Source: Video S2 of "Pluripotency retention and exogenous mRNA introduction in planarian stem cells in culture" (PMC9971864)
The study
The authors look for conditions to keep neoblasts (adult stem cells) of the planarian flatworm Schmidtea mediterranea in short-term culture, and test ways of delivering mRNA into them.

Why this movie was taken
It follows the behaviour of live X1(FS) cells after isolation. These are unstained cells sorted by forward and side scatter; only about a quarter are neoblasts (smedwi-1+), and no marker in the movie tells which. Single grey-scale transmitted-light panel, no fluorescence; the methods give a 20x Ph1 (phase) objective and poly-D-lysine-coated dishes. The matching figure used IPM medium with 5% CO2; the movie's own medium is not stated. Images were taken every 5 min; the printed clock runs from -70 to 75 min, and what zero marks is not stated. The white scale bar has no printed length.

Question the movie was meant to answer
Do freshly sorted cells divide in culture, and if one does, how do the resulting cells compare?

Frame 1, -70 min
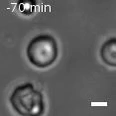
Neoblasts are the only somatic cells known to divide in planarians: in the worm they renew themselves and supply progenitors for every tissue, guided by signals from surrounding muscle, gut and other cells. Here that environment is gone. The cells have been dissociated, sorted by size and granularity and left on poly-lysine, so the movie probes whether a cell that probably entered the dish already partway through its cycle can still build a spindle, cleave and yield two viable cells, and whether those two match. Because only about a quarter of X1(FS) cells are smedwi-1+, identity has to be left open, although a completed division would favour a neoblast.

At this point the central cell is single, intact and nearly spherical, with a smooth margin and no cleavage furrow. Its roundness could reflect mitotic rounding, but freshly dissociated cells with weak adhesion also round up, and its similarly round neighbour makes that simpler reading just as plausible. The small dark spot inside might be a nucleolus or just a phase effect; no chromosomes or spindle can be resolved, so cycle stage is unknown. The lower neighbour has an angular, indented outline and a refractile inclusion, so it may be a different cell type, a spreading cell or a damaged one.

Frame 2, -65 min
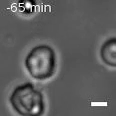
The central cell is mobile and deformable rather than firmly anchored. In five minutes it shifts by roughly a third of its diameter toward the angular neighbour while the other cells stay put, which rules out stage drift. Its smooth, near-spherical margin becomes slightly elongated, with a blunt corner on the side away from the round neighbour, suggesting that its actomyosin cortex is now under uneven tension or that adhesion is pulling it locally.

The movement could be active crawling or blebbing, but no protrusion is visible, and a weakly attached cell could simply have rolled or been carried by the medium. Rolling would also explain why its bright internal patch is now on the opposite side. The central dark spot has become an elongated oval. Chromosomes aligning on a spindle could look like this, but so could a nucleolus seen from a new angle, so it is not evidence of mitosis. There is no furrow, and the neighbours are essentially unchanged.

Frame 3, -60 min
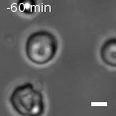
The central cell reverses course and rounds up again, so its earlier approach to the angular neighbour was not the start of a lasting contact. In five minutes it moves nearly half its diameter back the other way while both neighbours hold position. Its blunt corner is gone and the outline is almost circular. A living cortex could do this by evening out its tension, and releasing a local attachment to the poly-lysine would have the same effect. The bright patch stays on the same side as before, which argues against a large roll in this interval. Passive drift of a loosely held cell remains the simplest explanation, since no protrusion leads the movement.

The dark oval inside now looks rounder and sits slightly toward the trailing side. That weakens the idea of a chromosome plate seen edge-on, but a change in orientation or focus could also alter its shape. Rounding fits mitotic entry as well as weak adhesion, and with no furrow the cycle stage is still unknown.

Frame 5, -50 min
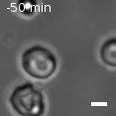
The central cell is still loosely held and keeps no lasting direction. It first moves about a third of its diameter away from the angular neighbour, toward the refractile cell at the field edge, then swings back by roughly four-fifths of a diameter and stops just short of the angular cell. Repeated reversals argue against persistent, polarised crawling. They fit a weakly attached cell nudged by the medium, perhaps on a flexible tether, although short bouts of active movement between frames remain possible.

Its outline changes along the way: a corner appears on the trailing side during the outward move, then the cell becomes a broader oval with a flattened flank. Such a corner could mark a point of adhesion or uneven cortical tension. The central dark spot is now larger and paler within a bright crescent, probably from tilt or focus; chromatin rearrangement cannot be excluded. There is no furrow, and an oval this slight and changeable is not evidence of anaphase elongation.

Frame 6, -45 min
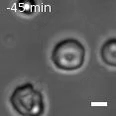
The central cell veers by about a right angle and travels nearly a full diameter, mostly toward the round neighbour, its largest step between frames so far. This takes it away from the angular cell and leaves it about half a diameter from the round neighbour, so it has still made no lasting contact with either cell. The neighbours barely move, so whatever holds them to the poly-lysine is not holding this cell as firmly. Another change of direction with no visible protrusion still favours passive displacement, possibly on a flexible tether. Neoblasts can migrate in the living worm, though, and a brief active movement could be missed at five-minute sampling.

The cell's oval has relaxed to a rounder outline with a slightly flattened flank facing the round neighbour, perhaps from uneven cortical tension. Its dark central spot is again compact, roughly triangular and ringed by brighter material. Its return weakens the idea that the pale spot at -50 min reflected progressive chromatin rearrangement; tilt or focus explains it more easily. The cell remains single and unfurrowed, at much the same size.

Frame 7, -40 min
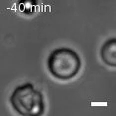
The central cell rounds up again, its flattened flank giving way to an almost perfectly circular outline at about the same diameter. A cortex under even actomyosin tension would produce this shape, and so would release of a local attachment to the poly-lysine. In other animal cells, mitotic entry stiffens the cortex and rounds the cell. This cell was also nearly circular at -70 and -60 min and lost that shape within minutes, so only sustained rounding would strengthen the case for mitosis.

It also drifts about a third of a diameter back toward the angular cell, a smaller step than the last, without touching it. No protrusion leads the way, so loose anchorage still explains the movement best.

Inside, the compact dark spot has become a broader, fainter patch. Nucleolar or chromatin reorganisation before division is possible, but the same paling reversed after -50 min, so tilt or focus is again the safer explanation. No furrow or chromosome plate is visible, and the neighbours are essentially unchanged.

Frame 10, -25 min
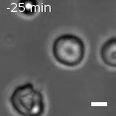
The central cell deforms while almost stationary, so its cortex is probably active rather than simply being carried along. Between -40 and -30 min it shifts only about a tenth of a diameter, yet its circle becomes faintly polygonal and then an angular oval about a sixth longer than wide. Uneven actomyosin tension or local adhesion would do this, although an irregular cell turning in place could look similar. By -25 min the oval has shortened and the cell has moved just over a third of a diameter away from the angular cell, leaving a flattened flank on that side.

The roundness at -40 min did not last, which weakens the case for mitotic rounding then. The dark spot is a short bar at -35 min, a faint streak roughly at right angles at -30 min, then compact again. The streak lies along the cell's long axis, whereas anaphase elongation would normally run across a chromosome plate. A tilting nucleus or nucleolus is simpler, but mitosis remains unproven either way. No furrow is visible.

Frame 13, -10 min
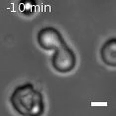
The central cell is dividing: it has most likely gone through anaphase and is now in cytokinesis. At -20 min it is rounder than in any earlier frame and its outline covers about 7% less area than at -25 min. By -15 min it is an oval about 1.4 times longer than wide, with a shallow dent on one flank, and by -10 min it is two lobes joined by a neck. Spindle elongation probably stretches the cell while an actomyosin ring pinches its equator, though neither is resolved. The whole cell also swings by about 50 degrees between -15 and -10 min, so it is still loosely held while it divides.

The furrow cuts much deeper on one side. Following the shortest swing, this is the flank already dented at -15 min, so the lopsidedness seems to travel with the cell. Uneven ring contractility or adhesion could cause it, as could a tilted cell.

Two rounded lobes of similar size argue against a bleb and suggest near-equal partitioning, but say nothing yet about matching fates. The central dark spot gives way to a bright interior in each lobe; segregated chromosomes cannot be seen. My earlier preference for weak adhesion as the cause of rounding now needs revising: the circle at -20 min was probably mitotic. Division favours a neoblast, but the lobes remain connected.

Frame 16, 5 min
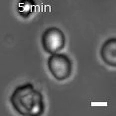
The dividing cell has finished furrowing and is now two daughter cells, so at least one sorted cell can complete cleavage outside the worm. Ingression ends fast: the open neck at -10 min is replaced by a dark boundary at -5 min, with two nearly circular daughters meeting at a narrow contact. Their similar diameters support near-equal partitioning of volume, and the completed division strengthens the case for a neoblast.

The daughters stay together while the pair swings by roughly a third of a right angle between -5 and 5 min. A midbody bridge probably still links them, although simple adhesion would also hold them; abscission cannot be judged here.

Both daughters then lose their roundness, one turning angular at 0 min and both oval by 5 min, as expected if the cortex relaxes after mitosis. One interior stays brighter, but cell thickness or height in the dish can explain that in phase contrast, so it is not evidence of different fates.

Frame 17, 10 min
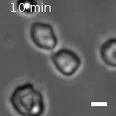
The two daughter cells move apart and lose their roundness. The dark contact that joined them at 5 min is replaced by a narrow gap, with their centres about 30% farther apart. Both are now angular ovals with outlines about a tenth larger in area. A fall in cortical tension after division, letting the cells flatten or begin gripping the poly-lysine, would do this, and so would turning. The undivided round neighbour also becomes angular in the same five minutes, however, so something shared in the dish, or cortical activity common to these cells, is as likely as mitotic exit.

The gap does not prove abscission. Cytokinetic bridges in other animal cells can last an hour or more (PMC9730121), and a thin one could be hidden in the phase halo. The pair's axis swings again by about a third of a right angle while the gap stays small, so a tether remains plausible; independent movement in opposite directions would look similar.

The daughters also match better: the bright interior of one has faded, and each shows a mottled interior with a small bright patch. The earlier contrast was therefore transient, probably optical, and the similar sizes still support near-equal division without revealing fate.

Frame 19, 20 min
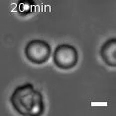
The two daughter cells draw back together and round up, so the separation at 10 min did not begin a lasting departure. Their centres come about a fifth closer, close to the 5 min spacing, though a narrow gap remains. One daughter rounds by 15 min while its sister is still an elongated oval; by 20 min both are nearly circular. Evened-out cortical tension or release of local grips on the poly-lysine would explain this. It weakens my earlier suggestion that they were flattening and gripping the dish.

If the shortest path identifies each cell, one daughter stays almost in place while its sister swings about a third of a right angle around it, then roughly three-quarters of one back. Staying paired through such reversals favours a link, probably a midbody bridge or simple adhesion. A faint dark trace crosses the gap at 15 min, but the phase halos make it inconclusive, so abscission stays open.

The daughters remain similar in size and interior texture, with the bright patches gone from both; their fates remain unknown.

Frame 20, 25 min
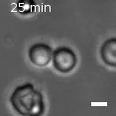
The daughter cells close up again instead of separating, which strengthens the case that something still links them. Their centres come about 15% closer and the gap narrows almost to contact, while the pair's axis barely turns. The pair also shifts slightly toward the angular neighbour, and the daughter nearer that neighbour moves more, closing in on its sister. A persisting midbody bridge or sticky membranes could hold them, but chance drift of two loosely held cells could also do this, so abscission remains unresolved.

Both daughters stay round with no protrusions, so they have not begun to spread on the poly-lysine. Their interiors differ again: one has a bright, off-centre patch and a thinned rim beside it, while its sister keeps an even rim and shows a small dark central spot. That spot could be a nucleolus re-forming after mitosis, but tilt or height in the dish could produce the whole contrast, as probably happened at 5 min. Similar diameters still favour near-equal division, and fate remains unknown.

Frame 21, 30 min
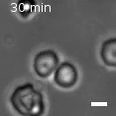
The two daughter cells travel together, the best evidence so far that something still joins them. Both shift toward the angular neighbour's side, by roughly half and two-thirds of a diameter, yet their spacing changes by only about 5% and their axis turns by about a fifth of a right angle. A persisting midbody bridge or adhesive membranes would couple them this way. Medium flow could carry both, but the neighbours hold position, so the pair remains loosely anchored. Abscission is still unresolved.

The internal contrast appears to swap: the daughter that had the bright patch now shows a dark central spot, while its sister has lost its spot and looks evenly bright. Unless they exchanged places between frames, this favours tilt or height over lasting nuclear differences and says nothing about fate.

One daughter becomes slightly angular and looks a little larger than its sister, possibly from uneven cortical tension or turning. The undivided round neighbour also becomes squarer, so such deformation is not specific to leaving mitosis.

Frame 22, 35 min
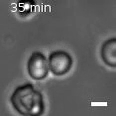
The two daughter cells now seem to press against each other along a broader contact, which fits adhesive membranes holding them as well as any midbody bridge. Their facing flanks flatten and the dark rim fades between them, although overlapping phase halos could hide a thin gap. The pair swings by about two-fifths of a right angle, yet the spacing between their centres is nearly unchanged. Moving as a unit again strengthens the case for a link, and abscission remains unresolved.

The daughter nearer the angular neighbour, until now fairly round, becomes an oval about a third longer than wide, elongated along the contact. Flattening against its sister under a softer interphase cortex would do this, as would an irregular cell turning. Two bright patches lie along its long axis, but no furrow separates them, and a second division so soon is unlikely; a lensing effect is simpler. Its sister stays rounder and evenly textured, a difference that may again be transient. The round neighbour loses its squarish outline, so such shape changes reverse in undivided cells too.

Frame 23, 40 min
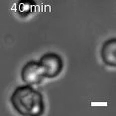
The two daughter cells travel together toward the angular neighbour and press closer, so the link between them still holds. Each moves about a third of a diameter or slightly more, while their centres come about a tenth closer and their axis turns only slightly. The leading daughter now reaches the neighbour's edge, though overlapping phase halos hide whether membranes touch. The neighbour's notched flank becomes smoother there, perhaps because it is pushed or its own cortex relaxes.

A bright strip crosses the daughters' contact where the dark rim is missing. One daughter partly overlapping the other is the simplest explanation; a broad cytoplasmic bridge or reopening furrow is possible, but both notches remain, so this is not evidence of fusion or failed cytokinesis. The leading daughter also loses its oval shape and paired bright patches, which weakens any idea of a second division. The outer sister stays round, and the new brightness difference says nothing about fate.

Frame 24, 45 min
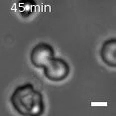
The two daughter cells leave the angular neighbour as a pair, so that contact was brief while their own link holds. The pair's midpoint shifts a little over a third of a diameter away and its axis swings by roughly three-quarters of a right angle, assuming each daughter took the shortest path, yet the spacing between their centres is almost unchanged. The daughter that had reached the neighbour makes most of this move, about three-quarters of a diameter, while its sister shifts about a quarter. Such a large turn at fixed spacing fits a tethered or adhering couple pivoting on a weak hold to the poly-lysine. The neighbour's notch returns once they leave, so its smoothing was a reversible push or merely overlapping halos.

Both daughters are round again and similar in size, with a clear notch on each side of the waist. The dark rim is still missing between them, and their bright interiors appear continuous. Tight adhesion with partial overlap remains simplest, but its persistence through this turn makes a reopened furrow harder to dismiss. The waist has not obviously widened, so fusion or failed cytokinesis is unproven.

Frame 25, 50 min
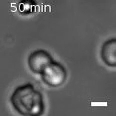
The two daughter cells press closer together and remain linked, but a boundary between them is partly visible again, so two adhering cells are more likely than a reopened furrow. A dark wedge now cuts in from the notch facing the angular neighbour, and the continuous bright interior of 45 min is interrupted there. The opposite notch is shallower and the waist perhaps a fifth wider, as expected if adhesive membranes draw the daughters together or one tilts over the other. The boundary is incomplete, so partial fusion or a retained bridge cannot be excluded.

The pair drifts back toward the angular neighbour by about a fifth to a third of a diameter without reaching it, its axis barely turning, which still fits a weakly anchored couple.

One daughter now shows two bright patches and a thinner rim while its sister dims. Similar patches vanished after 35 min, so lensing or height is likelier than diverging fates; their diameters remain similar.

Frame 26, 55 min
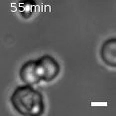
The two daughter cells stay coupled through another large turn and press closer, while their interiors become more clearly separate, further weakening the reopened-furrow idea from 45 min. By the shortest path, the pair's axis swings about three-fifths of a right angle. The pair's end-to-end length shortens by about a tenth, which brings the centres roughly a fifth closer. Tighter membrane adhesion or one cell sliding partly over the other would do this, with or without a midbody bridge. The daughters' bright interiors are divided by a darker zone between two distinct notches.

A compact bright spot now sits at the contact. It could be a lens-like overlap of the cells, or the patch seen near the contact at 50 min viewed from a new angle; a midbody or vesicle is possible, but nothing here identifies one.

One daughter again reaches the angular neighbour, whose notched flank smooths as it did at 40 min, probably from a slight push or overlapping halos. The daughters remain similar in size, and the renewed shift in internal brightness says nothing about fate.

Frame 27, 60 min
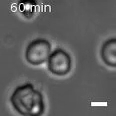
The daughter cells loosen their close contact while staying paired, showing that the tight apposition since about 35 min was reversible. Their centres move about half again as far apart, and they now meet at a narrow contact with deep notches on both sides. One daughter has a continuous dark rim there, while its sister's rim is fainter. This makes fusion or a reopened furrow at 45 min very unlikely; adhesion with partial overlap explains those frames better. The bright spot at the contact is gone, so it too was probably a lensing effect of overlap.

By the shortest path, the pair swings about half a right angle and leaves the angular neighbour, one daughter moving most of a diameter and the other a little over half. The neighbour's notch returns, as it did at 45 min. A midbody bridge or residual adhesion could still couple the daughters, so abscission remains open.

The daughters are close in size, and each shows a small dark central spot, possibly a nucleolus or a phase effect. They look alike again, but their fates remain unknown.

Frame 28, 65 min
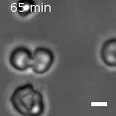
The two daughter cells make one of their largest joint moves so far and stay coupled, strengthening the case for adhesion or a persisting midbody bridge. By the shortest path, each travels about three-quarters of a diameter in nearly the same direction, passing the angular neighbour without clear contact. Their centres also come 10 to 20% closer, so the looser contact of 60 min tightens again, and their axis turns by about a quarter of a right angle. The refractile cell at the field edge shifts slightly the same way while the other neighbours stay put, so medium flow acting on loosely held cells is plausible; no protrusion suggests crawling.

A short, neck-like zone now joins the daughters between two notches, and the rim seen there at 60 min has faded. It is too broad for a typical midbody, so partial overlap is simpler, although a cytoplasmic connection cannot be excluded; my "very unlikely" for a reopened furrow was slightly too strong.

Both small central spots give way to bright patches, weakening the nucleolus reading. The daughters remain similar in size, their fates unknown.

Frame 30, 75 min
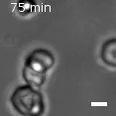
The two daughter cells prove to be separate bodies that still stay together. At 70 min each is an oval with its own nearly complete dark rim, and the neck of 65 min is gone. My renewed caution about a reopened furrow there was therefore probably unnecessary, although a thin midbody bridge could still hide at the contact. One daughter swings about half a diameter toward the angular neighbour while its sister barely moves, and their centres move 10 to 25% farther apart. The neighbour's notched flank smooths as this daughter arrives.

By 75 min the same daughter has pivoted around its sister by a further third of a right angle, and the centres are roughly 40% closer. The daughters' margins now cross around an intense bright spot, most simply one cell tilting over the other and focusing light. The lower daughter becomes angular where it meets the neighbour. The small pale bump beneath it lies where a faint rounded body has sat beside the neighbour's notch since the start, so it probably belongs to that neighbour or to debris and is not good evidence of a new bleb on the daughter.

The movie thus ends with one sorted cell divided into two similarly sized, apparently intact daughters about 80 min after cleavage. This favours a neoblast parent, but their molecular fates remain untested.

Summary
Planarian neoblasts divide in the worm under signals from surrounding tissue. Here, a sorted cell completes cleavage without that tissue, probably having entered culture already partway through its cycle. From -70 to -25 min it stays single, shifts about and changes shape, most simply because it holds the poly-lysine weakly while its cortical tension varies. At -20 min it is rounder and slightly smaller in outline than before, probably in mitosis; it elongates by -15 min and has two lobes by -10 min. This fits spindle elongation followed by actomyosin ring constriction, although neither structure is resolved. A boundary separates two daughters at -5 min.

The daughters then lose and regain roundness, part slightly at 10 min and draw together again. An undivided neighbour also turns angular at 10 min, so these shape changes need not mark mitotic exit. The daughters travel and pivot as a pair, pressing together from 35 min, apparently overlapping from 40 to 55 min and again at 65 and 75 min, and separating more clearly at 60 and 70 min. A midbody bridge or membrane adhesion probably links them; abscission cannot be judged. No second division occurs.

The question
The movie answers this partly. It clearly shows that a freshly sorted cell can divide in culture: the cell is single at -20 min, furrowed at -10 min and two-bodied at -5 min, and separate outlines at 20 and 70 min argue against furrow regression. One event gives no division frequency.

The daughters look alike. At 20 min their diameters are equal within measurement, each about four-fifths of the parent's, as expected if the parent's volume is split equally. The companion time-lapse shows that this is not automatic: there one daughter stays about 1.5 times wider than its sister to the end. Differences in brightness and shape here come and go, and the contrast at 75 min is confounded by overlap. Division favours a neoblast parent, but equal size is not equal fate. In the worm, division type has been scored from smedwi-1 levels in cell pairs (PMC12286600), and without such markers the movie cannot show whether the daughters match molecularly.

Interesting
1. The daughters stay paired for about 80 min despite large turns. A long-lived midbody bridge or adhesion could let sisters share contents or signals. In human fibroblasts replated on poly-lysine after suspension, cells attach without spreading and abscission does not occur (PMC5823655), so weak grip could itself prolong a bridge here. I am fairly confident of the coupling, but not its cause. Membrane and tubulin dyes, photobleaching of a cytoplasmic dye across the contact, or gentle flow could separate these possibilities.

2. The furrow at -10 min cuts deeper on one side, and by the shortest path this is the flank already dented at -15 min, before the cell swung about 50 degrees. That favours a property of the cell, such as uneven ring contractility, over something fixed nearby, but a tilted cell could look the same. In HeLa cells, strong substrate adhesion makes ingression lopsided (PMC4949487). Confidence is low to moderate. Faster three-dimensional imaging with live actin or myosin reporters, delivered as mRNA if feasible, on adhesive and non-adhesive dishes would test this.

3. The angular neighbour's notched flank smooths when a daughter reaches it at 40, 55 and 70 min, and the notch returned after the first two encounters; at 75 min overlap obscures it. The rest of this cell hardly changes over the movie, so an elastic push or overlapping phase halos is likelier than an active response. Confidence is low. Membrane-labelled confocal imaging, and pressing the notch with a bead, would distinguish these; a viability dye would show whether the neighbour is alive.

